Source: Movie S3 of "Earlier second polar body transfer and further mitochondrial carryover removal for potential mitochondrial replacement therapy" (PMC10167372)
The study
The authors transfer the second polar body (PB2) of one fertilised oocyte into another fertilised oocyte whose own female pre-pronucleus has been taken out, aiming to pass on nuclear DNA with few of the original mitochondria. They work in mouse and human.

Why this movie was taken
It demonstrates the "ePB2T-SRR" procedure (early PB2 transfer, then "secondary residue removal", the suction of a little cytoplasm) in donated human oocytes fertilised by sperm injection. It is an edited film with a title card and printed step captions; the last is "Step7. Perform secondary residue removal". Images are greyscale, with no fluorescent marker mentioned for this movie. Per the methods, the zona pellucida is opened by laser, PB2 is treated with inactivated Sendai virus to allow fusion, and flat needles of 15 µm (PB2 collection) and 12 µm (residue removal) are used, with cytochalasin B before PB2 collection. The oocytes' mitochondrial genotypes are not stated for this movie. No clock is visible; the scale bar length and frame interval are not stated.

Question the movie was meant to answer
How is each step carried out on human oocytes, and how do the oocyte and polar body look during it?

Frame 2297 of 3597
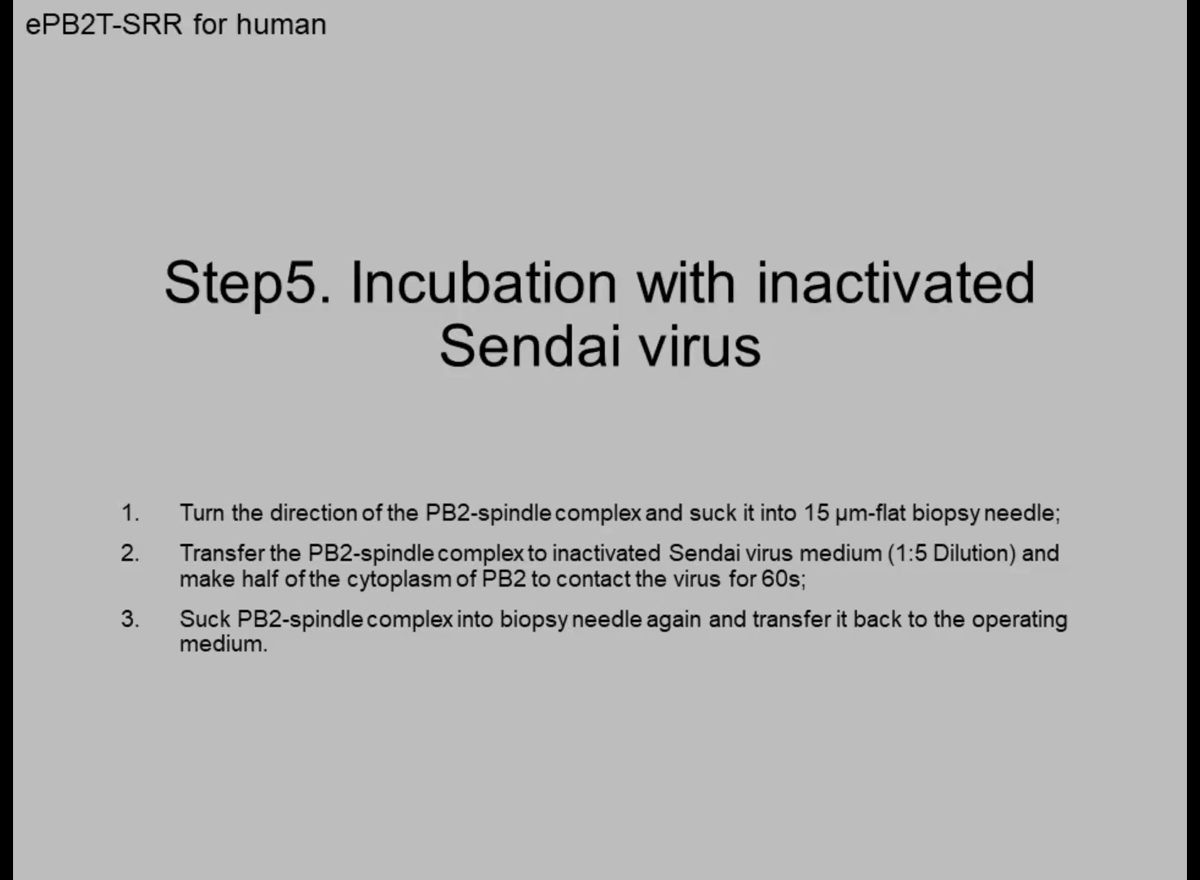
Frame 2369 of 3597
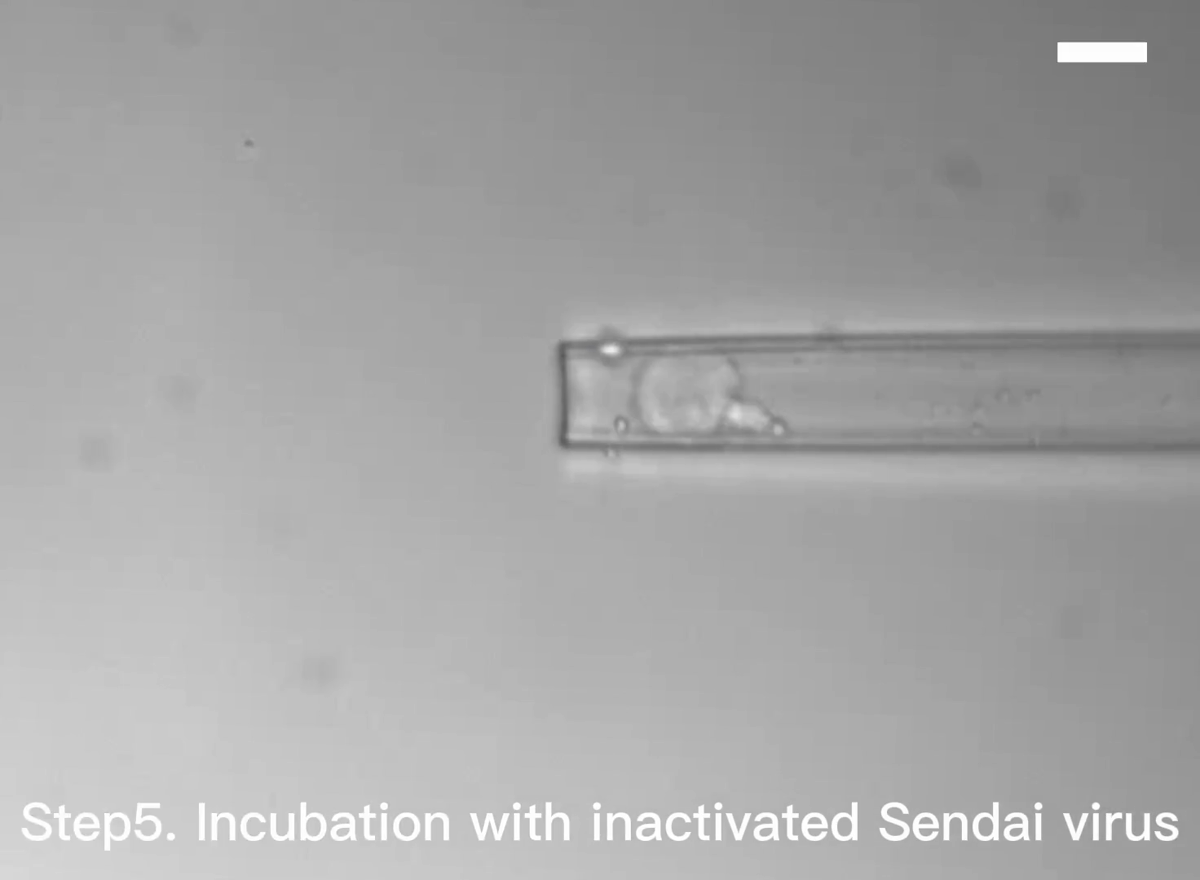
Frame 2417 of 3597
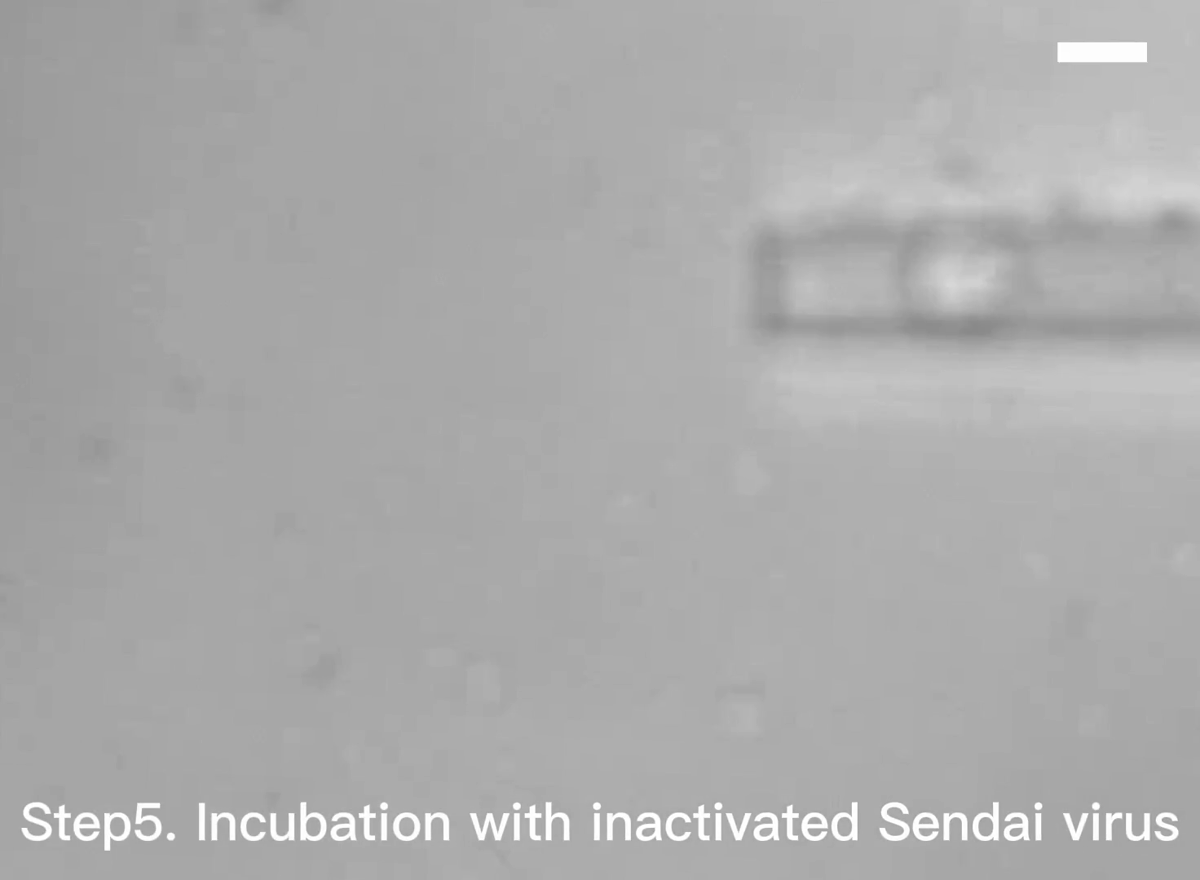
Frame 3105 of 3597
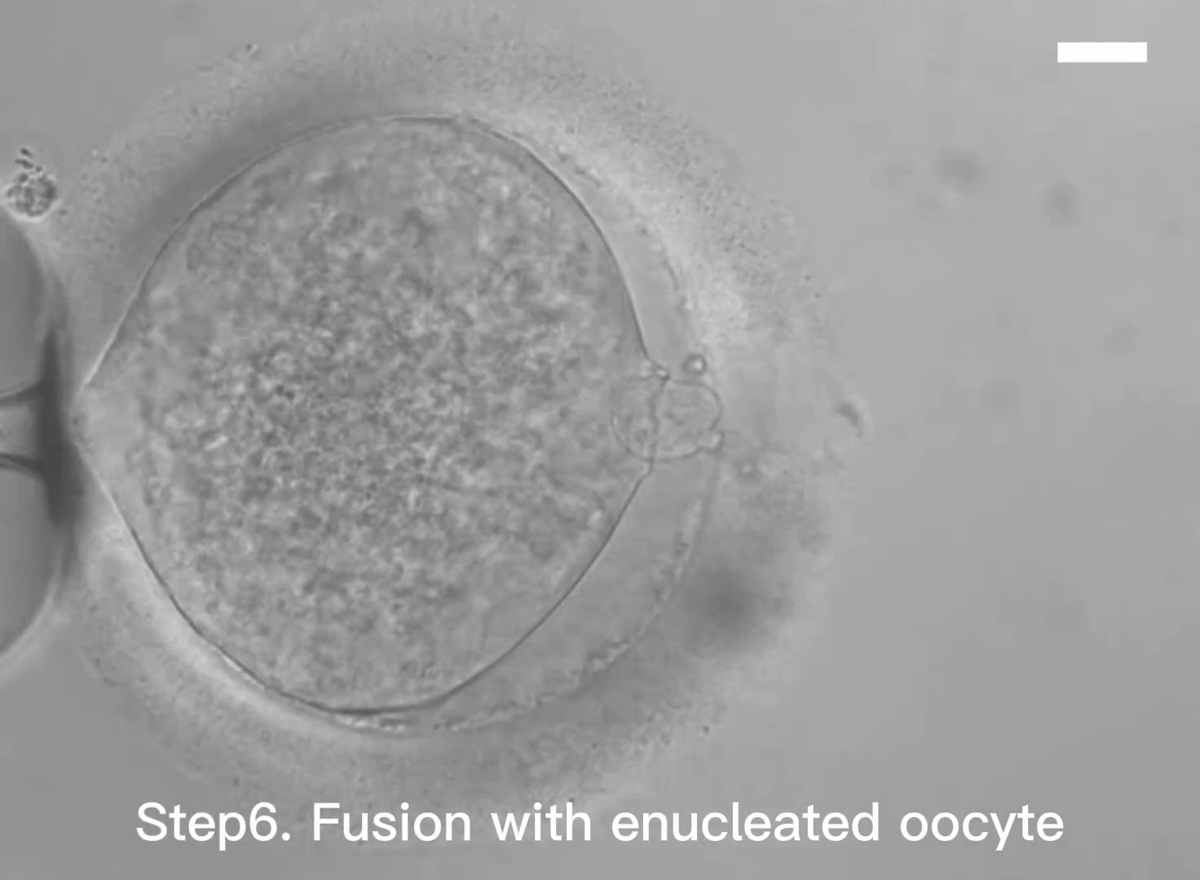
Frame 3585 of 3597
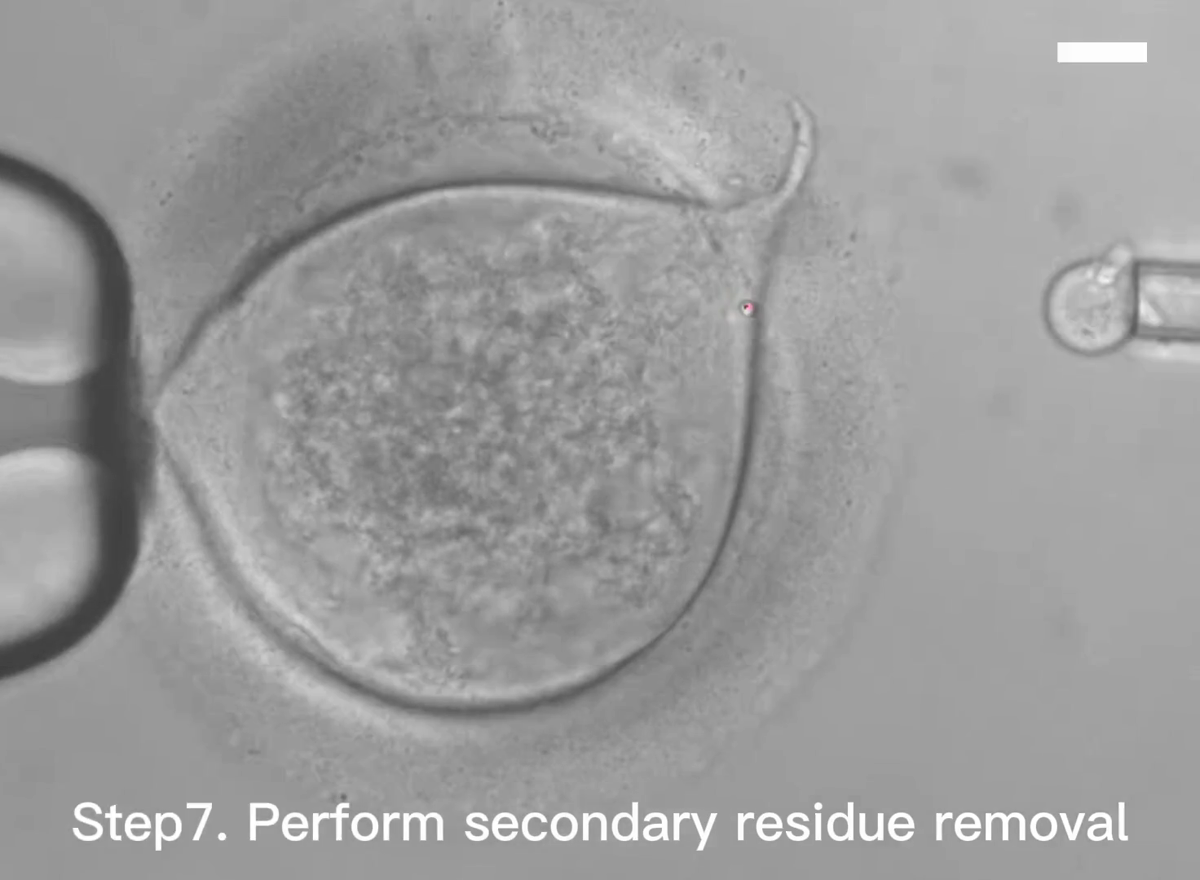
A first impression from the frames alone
PB2 loses volume while still a round bud, before it opens into the oocyte. Seen: PB2 first sits as a full-size round bud. It then becomes about a sixth narrower while still round with a constricted base (around 3175), and is later only a nub with a stalk (3277). Established: in two joined compartments with similar surface tension, the smaller sphere has the higher pressure and empties through a narrow opening. Inference: a small fusion pore or neck may limit the flow, so PB2 cytoplasm drains before the neck widens and the membranes flatten together. The contents would then enter as a local jet at one site. This differs from one abrupt merging and could affect where PB2 mitochondria and chromatin come to rest. Focus, sinking out of plane or osmotic shrinkage could mimic part of it, and the sequence consists of a few near-still views.

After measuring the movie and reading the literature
Polar body shrinks before its boundary visibly opens
In one human egg, but not in the one comparable mouse egg, a transferred polar body lost roughly 40% of its estimated volume while a boundary line with the egg was still clear, and then flattened away over a contact that was broad throughout, not through a visible narrow neck.

When a polar body is pressed onto a recipient egg, does it merge all at once or empty first? The decisive tests, a soluble dye in PB2, a membrane dye and a timed stack, cannot be run on this film, and the one mouse film that could repeat the order of events came out against it. What follows concerns one human egg.

The shrinkage is real. Over six near-still views, PB2 narrows from 88 to 72 pixels by the third, with about 41% of its estimated volume gone, and then falls to 37%, 18% and 5% of the start. Shifting the outline corners does not remove this. Egg radius and membrane sharpness hardly change, PB2 is not bulging into the egg, and before docking it was of similar size by eye.

The described shape is wrong where it matters. The base is broad, 0.8 of the width or more, and still 61 pixels when over 80% of the volume has gone. PB2 behaves like a drop with a pinned footprint that loses height. The final 'stalk' is the retained spindle protrusion on the outer side. No visible neck limits flow.

A weaker form survives in this egg. The dividing line keeps 0.77 of the free membrane's contrast in the third view and drops to 0.43 in the fourth, which fits small pores in a mostly intact boundary. But contrast is uneven along the line in views two and three, and the merged end-state still gives 0.48, so the boundary may already have been partly open. Lost volume could also have gone to the medium.

In the mouse film the dome does not shrink while the boundary is sharp and shrinks as it breaks up; views at similar focus agree by eye. The mouse dye film jumps from docked to merged in 20 minutes and cannot be scored.

The paper reports fusion within half an hour, the protrusion left behind, and mitochondria lingering near the site. The figures opened show no volume or boundary sequence; supplementary images could not be opened. Fast pore formation and slower expansion are known for cell fusion, and shrinking PB2s in ordinary human zygotes.

My judgement: early content loss before the boundary broke up, 0.4 for this egg; rate control by a narrow opening, 0.1; the jet, no support.

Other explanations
1) Boundary already partly open at 3175, the line being the contact rim seen obliquely, and volume loss following wide opening. For: double line from view 2, uneven contrast in views 2-3, end contrast 0.48, S2 order. Against: contrast halves only after 3175. About 0.3.
2) Shrinkage of PB2 before fusion: water loss or leak after virus treatment, or the natural shrinking reported for human PB2 (PMC11989818). For: no dye; boundary line persists. Against: free PB2 about the same size through earlier steps, by eye; shrinkage runs on into merging. About 0.2.
3) Tilt, rotation or sinking out of plane between spliced views. For: the egg moves and the tail comes into view between views 1 and 2. Against: radius and membrane width steady, no inward bulge, monotonic fall. About 0.08 as the whole cause.
4) Adhesive spreading without volume loss. Against: chord does not grow while height and width fall. About 0.02.

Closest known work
Nearest: PMC10167372 (source; opened, passages and figures): the same event, its duration and mitochondria near the entry site. Left as new: only the outline and boundary sequence of one human fusion.
PMC2646142 (opened, passages): cell-cell fusion has fast pore formation ('microfusion') then slower pore expansion ('macrofusion'), cited for C. elegans and yeast. Same two-stage logic; different cells and fusogens, no emptying of a small partner in the passages read.
PMC10501449 (opened, passages): large secretory vesicles in fly glands empty through an expanding then constricting pore without collapsing into the surface. Similar emptying without merging; but outward and driven by actomyosin.
PMC11989818 (opened, passages): human PB2 can slowly shrink in ordinary ICSI zygotes, physical connection kept. A rival here.
PMC10553349 (opened, passages): spindle karyoplast fused with the same virus protein; no fusion shape sequence in the passages read.
PMC12547743 (not opened, search abstract only): Sendai fusion takes tens of minutes in single-virus assays.

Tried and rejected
- First tracing ran around the tail and inflated later volumes; redone with the tail cut and with jittered corners.
- Boundary contrast along a straight chord gave a similar drop (0.73, 0.63, 0.64, 0.36); repeated along the egg circle with a texture control. Position by position it is uneven in views 2 and 3, which counts against a fully intact boundary.
- S2 at a similar focus (3277, 3403, 3424, 3438): by eye the dome in 3277, 3403 and 3424 is of similar size with the line present, and only 3438 is clearly smaller, with an irregular line. So the focus change does not explain the mouse result away. Tracings at 3305, 3403 and 3424 have errors by the tail root; their volumes are rough.
- S1: red PB2 area fell 18-22% between views labelled -20 and 0 min at thresholds 60-130, the outer red body changing by about 1% or less. Not used: mitochondrial stain is not a cell outline, focus unknown, and haze in the egg near PB2 rose in three of five boxes and fell in two.
- Flow could not be tested by egg swelling: the whole PB2 would change the radius by about 0.1% (inference).
- Searches for PB2 emptying found none.

